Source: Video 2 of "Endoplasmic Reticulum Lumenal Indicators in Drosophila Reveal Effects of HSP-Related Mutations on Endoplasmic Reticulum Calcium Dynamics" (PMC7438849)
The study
The authors made GAL4-driven calcium sensors targeted to the lumen of the endoplasmic reticulum (ER), and recorded ER and cytoplasmic calcium in axons and presynaptic terminals of dissected third-instar Drosophila larvae during electrical nerve stimulation.

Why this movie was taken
It is the axonal example. It shows the axon of the RP2 Type Is motor neuron where it passes over muscle 4. FMR-GMR27E09-GAL4 drives both sensors: ER-GCaMP6-210 in the ER lumen (green) and jRCaMP1b in the cytoplasm (magenta); each gets brighter when calcium rises in its compartment. No mutant is mentioned in the caption. The cut segmental nerve is stimulated at 20 Hz; the general protocol is about 10 s of baseline, then 2 s of stimulation. Wide-field imaging, acquired at 10 frames per second; the movie has 80 frames and its printed clock runs from 00:00 to 00:39 (apparently min:s), so about 0.5 s per frame. Two-colour overlay, single panel. Scale bar 5 µm.

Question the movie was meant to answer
Do ER lumenal and cytoplasmic calcium signals in the axon change with nerve stimulation, and if so, when, where and for how long?

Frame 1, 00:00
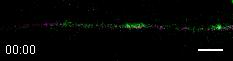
The RP2 motor neuron is at rest here, its axon crossing muscle 4 before any expected stimulation. The axon carries action potentials to type Is boutons, and a largely continuous network of ER tubules runs inside it. From other work, SERCA pumps keep ER lumenal calcium at hundreds of micromolar, while pumps and exchangers hold the cytoplasm near 100 nM. Spikes can open voltage-gated channels and let calcium into the cytoplasm. The ER could then either release calcium through ryanodine or IP3 receptors, dimming ER-GCaMP6-210, or take up the excess through SERCA, brightening it. Because the segmental nerve is cut, the 20 Hz train should supply most of the spikes, and the paired sensors test which compartment responds first and which way the ER moves.

At baseline the cytoplasm looks calcium-poor, with jRCaMP1b faint and patchy along the axon. ER-GCaMP6-210 already reports a calcium-containing lumen, weak along most of the axon but stronger in a few patches, the largest 3–4 µm long. Those patches probably mark locally denser ER or slight axonal swellings, although higher lumenal calcium or better focus would look the same, since brightness depends on both sensor amount and calcium. Only change over time can separate these.

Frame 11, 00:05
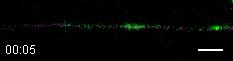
The axon is still at rest. Over these five seconds jRCaMP1b stays faint and patchy with no rise spreading along the axon, so no burst of spikes large enough for this sensor to report has reached it. That fits a severed nerve before stimulation, although single spikes could pass undetected.

The ER lumen also holds steady. The main ER-GCaMP6-210 patches keep their places, and the apparent sharpening of the one at the axon's far end is no larger than the flicker between neighbouring frames. Their persistence argues against brief local calcium events, and cargo moving by fast axonal transport, at roughly 1 µm/s in other work, would have travelled several micrometres by now. Locally denser ER or axonal swellings remain the likelier explanation, but a standing difference in lumenal calcium is not excluded. Uptake by SERCA probably balances a slow leak, giving a stable baseline against which to judge the train.

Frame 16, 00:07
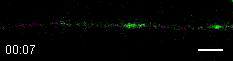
Neither compartment of the RP2 axon has visibly changed its calcium, so the neuron still appears to be at rest. jRCaMP1b remains faint and patchy with no rise along the axon, as expected if the roughly 10 s baseline has not ended and few or no spikes are arriving.

The ER lumen also keeps its pattern: ER-GCaMP6-210 stays strongest in the same two patches. The longer, mid-axon patch looks narrower and more concentrated at 00:07, but its outline and grain vary from moment to moment by about as much, so this is not evidence of local release or refilling. The ER there is probably stationary on this timescale, with lumenal calcium near steady state. In the stretches between patches the signal is close to noise, so small or brief lumenal changes could go unseen; the patches will be the most reliable places to judge an ER response.

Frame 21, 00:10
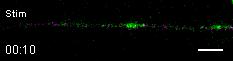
The train is just starting, as the "Stim" label first appears at 00:10, but neither calcium sensor in the RP2 axon has visibly responded yet. jRCaMP1b is still faint and patchy along the axon, so cytoplasmic calcium has not risen above what this sensor can report. At 20 Hz spikes arrive every 50 ms, so this frame may include none or only a few. Each probably admits little calcium through the axon's voltage-gated channels, and buffering plus the sensor's own rise time would delay a visible signal until several spikes have summed.

The ER lumen also stays at its resting level. ER-GCaMP6-210 keeps its two main patches, and the compact look of the mid-axon one falls within the earlier flicker. There is thus no sign of rapid ER release at onset. If the ER instead takes up calcium through SERCA, its signal should follow the cytoplasmic rise, so the next second or two should be informative.

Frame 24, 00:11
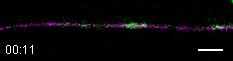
The RP2 axon's cytoplasm is now filling with calcium. jRCaMP1b hardly changes in the first half second, rises by the next step along the whole visible axon, then becomes a nearly continuous bright line as the "Stim" label disappears. The label lasted about 1.5 s, so some 30 spikes were probably delivered by now. This build-up fits spikes opening voltage-gated channels and admitting calcium faster than buffers, pumps and exchangers remove it, though the sensor's own lag probably contributes. The rise appears on both sides of the mid-axon patch without a clear travelling front, as expected if each spike invades this short stretch within milliseconds; a store-release wave would normally be slower, but half-second steps cannot exclude local release.

The ER lumen has not dimmed anywhere. ER-GCaMP6-210 in the mid-axon patch is about a quarter brighter than at rest, beyond its earlier flicker, while the far-end patch and the stretch between the two show no gain although their jRCaMP1b is already high. Signal overlap alone is therefore an unlikely cause, and the ER may already be starting to take up calcium, probably through SERCA; one time point cannot settle this. Cytoplasmic calcium leads, with no visible net ER depletion.

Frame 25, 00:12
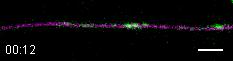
The RP2 axon's cytoplasmic calcium reaches its peak now, about 2 s after the train began. jRCaMP1b is still brighter than half a second ago along most of the axon and forms a nearly continuous line on both sides of the mid-axon patch. If the train ran its usual 2 s, the last spikes have only just arrived, so entry through voltage-gated channels still matched or exceeded removal by plasma-membrane pumps, exchangers and SERCA; the slow kinetics of jRCaMP1b could also push the apparent peak later.

The ER lumen is filling at the same time. ER-GCaMP6-210 now stands above its resting range in the mid-axon patch, the smaller patch, the thinner ER between them, the weak stretch toward the far end and, less securely, the far-end patch. A rise in so many places at once is not local flicker. It follows the cytoplasmic rise by roughly half a second to a second, as SERCA uptake from a calcium-rich cytoplasm would produce, and no part of the ER has dimmed, so any release is outweighed by uptake.

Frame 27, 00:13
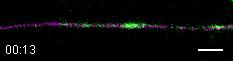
The RP2 axon is now starting to clear its cytoplasmic calcium while its ER lumen keeps filling. Over this second jRCaMP1b loses about a quarter of its rise and turns patchier, most clearly between the two main ER patches, though it remains far above rest. Pumps, exchangers and SERCA are probably removing the load now that entry has stopped.

ER-GCaMP6-210 brightens in two successive steps in the mid-axon patch, which has gone from about a third above rest to three quarters above it. It also strengthens in the smaller patch and the thinner ER beside it, and on the other side toward the far end. The far-end patch changes its outline but stays brighter than at rest, so it keeps its gain of 00:12. A lumenal rise that continues while the cytoplasmic signal falls fits SERCA uptake and argues against net store release. In other larvae, ER calcium in Type Is terminals likewise rises late and outlasts the cytoplasmic signal, but after a brief initial dip (PMC10072275); no such dip is visible here.

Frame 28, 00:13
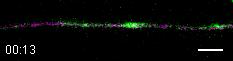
The RP2 axon keeps clearing its cytoplasmic calcium while more of its ER fills. In about half a second jRCaMP1b drops in every stretch, most in the one beyond the smaller ER patch, leaving somewhat more than half of its peak rise. The fall is smooth along the axon rather than confined to one place, although the weak signal makes the line look patchy, so pumps and exchangers are probably at work all along the membrane.

The mid-axon ER patch stays as bright and solid as half a second ago but does not clearly grow. ER-GCaMP6-210 instead strengthens most in the smaller patch and the thin ER around it, and slightly in the far-end patch. These gains exceed the resting flicker, so SERCA uptake is not confined to the largest patch. The opposite direction of the two signals still favours uptake over net release; whether the ER gain outlasts the cytoplasmic transient is the next test.

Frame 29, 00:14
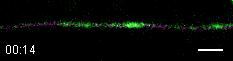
The RP2 axon has now cleared more than half of its cytoplasmic load, while its ER continues to fill. jRCaMP1b falls further along the whole axon, including the segment beyond the smaller ER patch, and about two fifths of its peak rise remains, so the cytoplasm is not yet at rest. Half of the signal is lost within about 2 s of the peak, with no stretch clearly held back; sensor unbinding probably slows the apparent fall somewhat.

ER-GCaMP6-210 moves the other way. The smaller patch, the thinner ER between it and the mid-axon patch, and the far-end patch all gain, while the mid-axon patch holds its earlier gain. Lumenal filling is therefore general along this stretch of axon. Because the lumenal signal climbs as jRCaMP1b fades, bleed-through from the cytoplasmic sensor is an unlikely explanation. SERCA has probably moved part of the load into the ER, where slow leak would hold it for longer.

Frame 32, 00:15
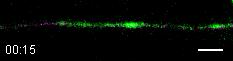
The RP2 axon's ER is close to its fullest, and the gain shows along all of the visible axon, while the cytoplasm approaches rest. Over about 1.5 s jRCaMP1b fades until only about a fifth of its peak rise remains, spread along the axon rather than kept in one segment. ER-GCaMP6-210 in the mid-axon patch is now nearly twice its resting brightness and the signal becomes almost continuous from there to the smaller patch. The far-end patch is about one and a half times as bright as at rest, and the weak stretch leading to it has roughly doubled.

The thin ER therefore takes part as well as the patches, so SERCA uptake probably occurs along the whole lumen. Calcium spreading through the connected ER could also contribute, although no front moves out from the patch. The rise is slowing as the cytoplasmic load runs out, as expected if that load is what SERCA is pumping. The ER response has now clearly outlasted most of the cytoplasmic one, consistent with slow leak from the lumen, slow sensor unbinding, or both.

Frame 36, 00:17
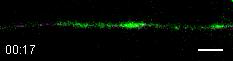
The RP2 axon has settled into a lasting after-effect of the train: its cytoplasm is almost back to rest while its ER still holds extra calcium. Over these two seconds jRCaMP1b falls to about a tenth of its peak rise, leaving faint streaks along the axon, so clearance is nearly complete some 5 s after the train.

ER-GCaMP6-210 stays bright in the mid-axon patch and along the thinner ER leading to the smaller patch, with no steady rise or fall beyond flicker. The far-end patch changes shape from step to step but remains well above its resting brightness, as does the weak stretch before it. A plateau is what I would expect once SERCA has little excess cytoplasmic calcium left to pump and lumenal leak is slow. With jRCaMP1b so low, overlap between the two signals cannot explain the ER gain, and a focus shift should have kept both signals raised; slow sensor unbinding might still prolong it.

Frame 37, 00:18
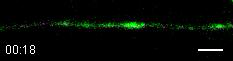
The RP2 axon stays in its post-train state, with its cytoplasm at or near rest and its ER still holding most, if not all, of the added calcium. jRCaMP1b leaves only faint, scattered traces beyond the smaller ER patch, and nothing rises again. This argues against any delayed release from the ER large enough for the sensor to report, as well as against a renewed burst of spikes.

ER-GCaMP6-210 remains bright in the mid-axon patch, some 6 s after the train. The thinner ER around the smaller patch looks more broken into clumps, but its signal is rearranged rather than clearly lost, and the change is no larger than earlier flicker. It is therefore not evidence that ER tubules moved or that calcium drained locally. Lumenal leak is probably slow enough that half a second or so removes too little to see; a steady decline over many seconds would be needed to show recovery.

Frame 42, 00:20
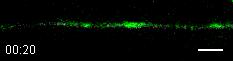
The RP2 axon's ER still holds its added calcium some 8 s after the train, while its cytoplasm stays at rest. Over these two seconds ER-GCaMP6-210 remains bright in the mid-axon patch, whose outline and grain vary without a steady fall. jRCaMP1b shows only faint scattered traces and does not rebound, so the lumen is not visibly returning its load in a burst.

The thinner ER between the mid-axon and smaller patches switches between nearly continuous and broken, and ends somewhat weaker, while the smaller patch looks more compact. Draining of the thin ER would look like this, and its larger membrane area per volume might speed leak, but the signal there was fuller half a second earlier, so flicker explains it as well.

A gain lasting this long makes slow sensor unbinding a less likely sole explanation. Lumenal calcium itself probably remains raised, with SERCA recapturing much of what leaks out.

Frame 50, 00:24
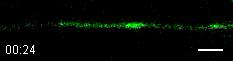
The RP2 axon's ER still holds most of its extra calcium about 12 s after the train, but its signal is beginning to ease. Over these four seconds ER-GCaMP6-210 slips slightly in the mid-axon patch and more in the smaller and far-end patches, while the thinner ER stays nearly continuous. Averaged over several moments, roughly 85% of the whole axon's gain is left. Because the drop is gradual and shared, it is not the step-to-step flicker; slow lumenal leak slightly ahead of SERCA recapture would produce it. Sensor bleaching would too, since the weaker ER signal already drifted down by about 1% per second before stimulation.

jRCaMP1b remains at its faint, scattered resting level, so any calcium leaving the lumen is slow enough for pumps and exchangers to clear unseen. ER-GCaMP6-210 is a low-affinity sensor, which should release calcium quickly, so a gain this long probably reflects raised lumenal calcium.

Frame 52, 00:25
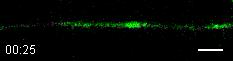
The RP2 axon does not visibly change state over this half second to one second: its ER still holds most of the added calcium about 13 s after the train, and its cytoplasm stays at rest. ER-GCaMP6-210 remains bright in the mid-axon patch and nearly continuous from there to the smaller patch. The mid-axon core looks grainier and less solid and the far-end patch lengthens, but both have varied this much before and neither gains or loses overall brightness beyond flicker.

jRCaMP1b leaves only scattered traces, with no sign of a released load. The easing of the ER signal seen over the preceding seconds is too slow to show over so short a step. That is what I would expect if SERCA recapture still nearly balances lumenal leak, and only averages over several seconds can follow the loss.

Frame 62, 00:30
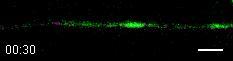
The RP2 axon's ER still holds much of its extra calcium about 18 s after the train, best where ER is most abundant. The mid-axon patch keeps its brightness and regains a solid core, and the far-end patch is also steady over these five seconds. The thinner ER and the smaller patch keep easing, so that roughly three quarters of the whole axon's gain remains. Slow leak exceeding SERCA recapture would look like this, and thin tubules, with more membrane per lumenal volume, might lose calcium sooner; bleaching that shows most in weak signal remains possible.

jRCaMP1b stays near rest, apart from a small faint spot just beyond the smaller patch. Similar weak signal was there before stimulation, and the spot does not spread, so it is not evidence of a spike burst or ER release. A slight swelling holding more cytoplasmic sensor is the likelier explanation, its flicker being noise in a weak signal.

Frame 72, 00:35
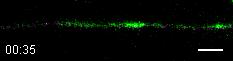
The RP2 axon's ER still appears to hold about two thirds of its added calcium some 23 s after the train, and its cytoplasm stays at rest. Over these five seconds ER-GCaMP6-210 slips a little further in the thinner ER and the weak stretch toward the far end, and barely in the mid-axon patch. The patch's narrower, grainier look at the end is within its usual flicker and is not a sudden loss. The slow shared easing continues at about 1% per second, as lumenal leak slightly outrunning SERCA recapture would give; because the ER signal drifted at a similar rate before stimulation, bleaching may account for much of it.

The small jRCaMP1b spot beyond the smaller patch flickers out and returns at the same place several times, and no cytoplasmic rise follows. That supports a fixed structure, such as a slight swelling with extra sensor, over a passing calcium event. Any ER calcium loss remains too slow to produce a visible cytoplasmic signal.

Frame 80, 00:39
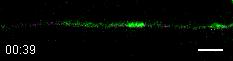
The RP2 axon's ER still holds part of its added calcium when the recording ends, about 27 s after the train, while its cytoplasm remains at rest. ER-GCaMP6-210 is clearly above its resting level along the axon, but it has continued to ease: about 60% of the peak gain remains overall and about 70% in the mid-axon patch, which looks solid yet is at its dimmest since filling. jRCaMP1b shows only faint scattered traces, with no sign of a returned load.

Overall, the cytoplasmic rise came during the train, peaked at its end and cleared within about 5 s. The lumenal rise began about a second later, spread along the whole visible axon including the far-end patch, peaked about 3–5 s after the train and then declined slowly. SERCA uptake followed by slow net leak best explains this order. The late decline is no faster than the drift before stimulation, so bleaching could account for much of it; a focus shift explains the gain poorly, since the cytoplasmic signal returned to rest.

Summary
The RP2 axon carries spikes over muscle 4 and contains a continuous ER that can take up calcium. From 00:00 to 00:10 both compartments were steady apart from a slight downward drift of the ER signal: jRCaMP1b was faint, while ER-GCaMP6-210 marked a calcium-containing lumen, strongest in a few stationary patches. The "Stim" label appeared at 00:10. Cytoplasmic calcium rose within about 1 s along the whole visible axon, probably through voltage-gated channels opened by each spike. It peaked at 00:12, fell by half by about 00:14 and was near rest by 00:16–00:17.

The ER responded slightly later and in the same direction. It showed no dimming at this time resolution. It began to brighten in the mid-axon patch at about 00:11, was brighter along most of the axon by 00:12, and peaked at about 00:15–00:17. The signal roughly doubled in the mid-axon patch, rose by about 60% in the far-end patch and rose two- to threefold in the thin ER. It then eased slowly to 00:39, leaving about 60% of the gain overall and about 70% in the mid-axon patch. SERCA uptake followed by slow net leak best explains this sequence, although the movie does not test SERCA directly.

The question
Both signals change with stimulation, along the whole visible axon. Cytoplasmic calcium is low at 00:00, highest at 00:12 and nearly back to rest at 00:16, so it lasts roughly 5–6 s. Lumenal calcium lags it by up to about a second, is plainly raised at 00:13, fullest at 00:15–00:17 and still above rest at 00:39, about 27 s after the train. Its full duration is unknown because recovery was not complete. The late decline, about 1% per second, matches the drift before stimulation, so bleaching cannot be separated from calcium loss. Bleaching cannot make the signal rise, and a focus shift should have kept jRCaMP1b raised too. Exact fold changes are unreliable because display contrast clips the weakest signal. This is one axon without an unstimulated control.

The companion recording of RP5 Type Is terminals shows the same order, with a late, lasting ER rise. Work on Type Is terminals also reports an ER rise that lags and outlasts the cytoplasmic one, after a brief initial dip (PMC10072275); no dip is visible in this axon.

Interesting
First, the ER gain greatly outlasts the cytoplasmic transient. The lumen might store a record of recent firing and alter later calcium handling or lumenal enzymes. I am confident of the persistence, less of its cause. Longer recordings, bleach correction, repeated trains, SERCA block and a calcium-insensitive ER marker would test it.

Second, the ER patches hold their positions for 39 s, and the two main ones lie about 17 µm apart. Electron microscopy of larval motor axons found small ER sheets with a cisterna about once per 20 µm, and brighter stretches of an ER marker were mostly stable over 200 s (PMC5576921). The patches could be such cisternae, but matching them is a guess. They are not special in responding, since thin ER brightens as well. A structural ER marker and electron microscopy of the same axon would test it.

Third, cytoplasmic calcium cleared with a time constant of roughly 1.3–2.6 s, slowest around the mid-axon patch, where ER is most abundant, and it cleared more slowly here than in the companion terminals. A local swelling with less membrane per volume could slow removal, or the axon may have fewer pumps than the terminal. My confidence is low, because display clipping shortens the apparent decay where signal is weak and the terminals belong to another neuron. Mapping decay against axon diameter and ER density, with and without SERCA block, would test it.

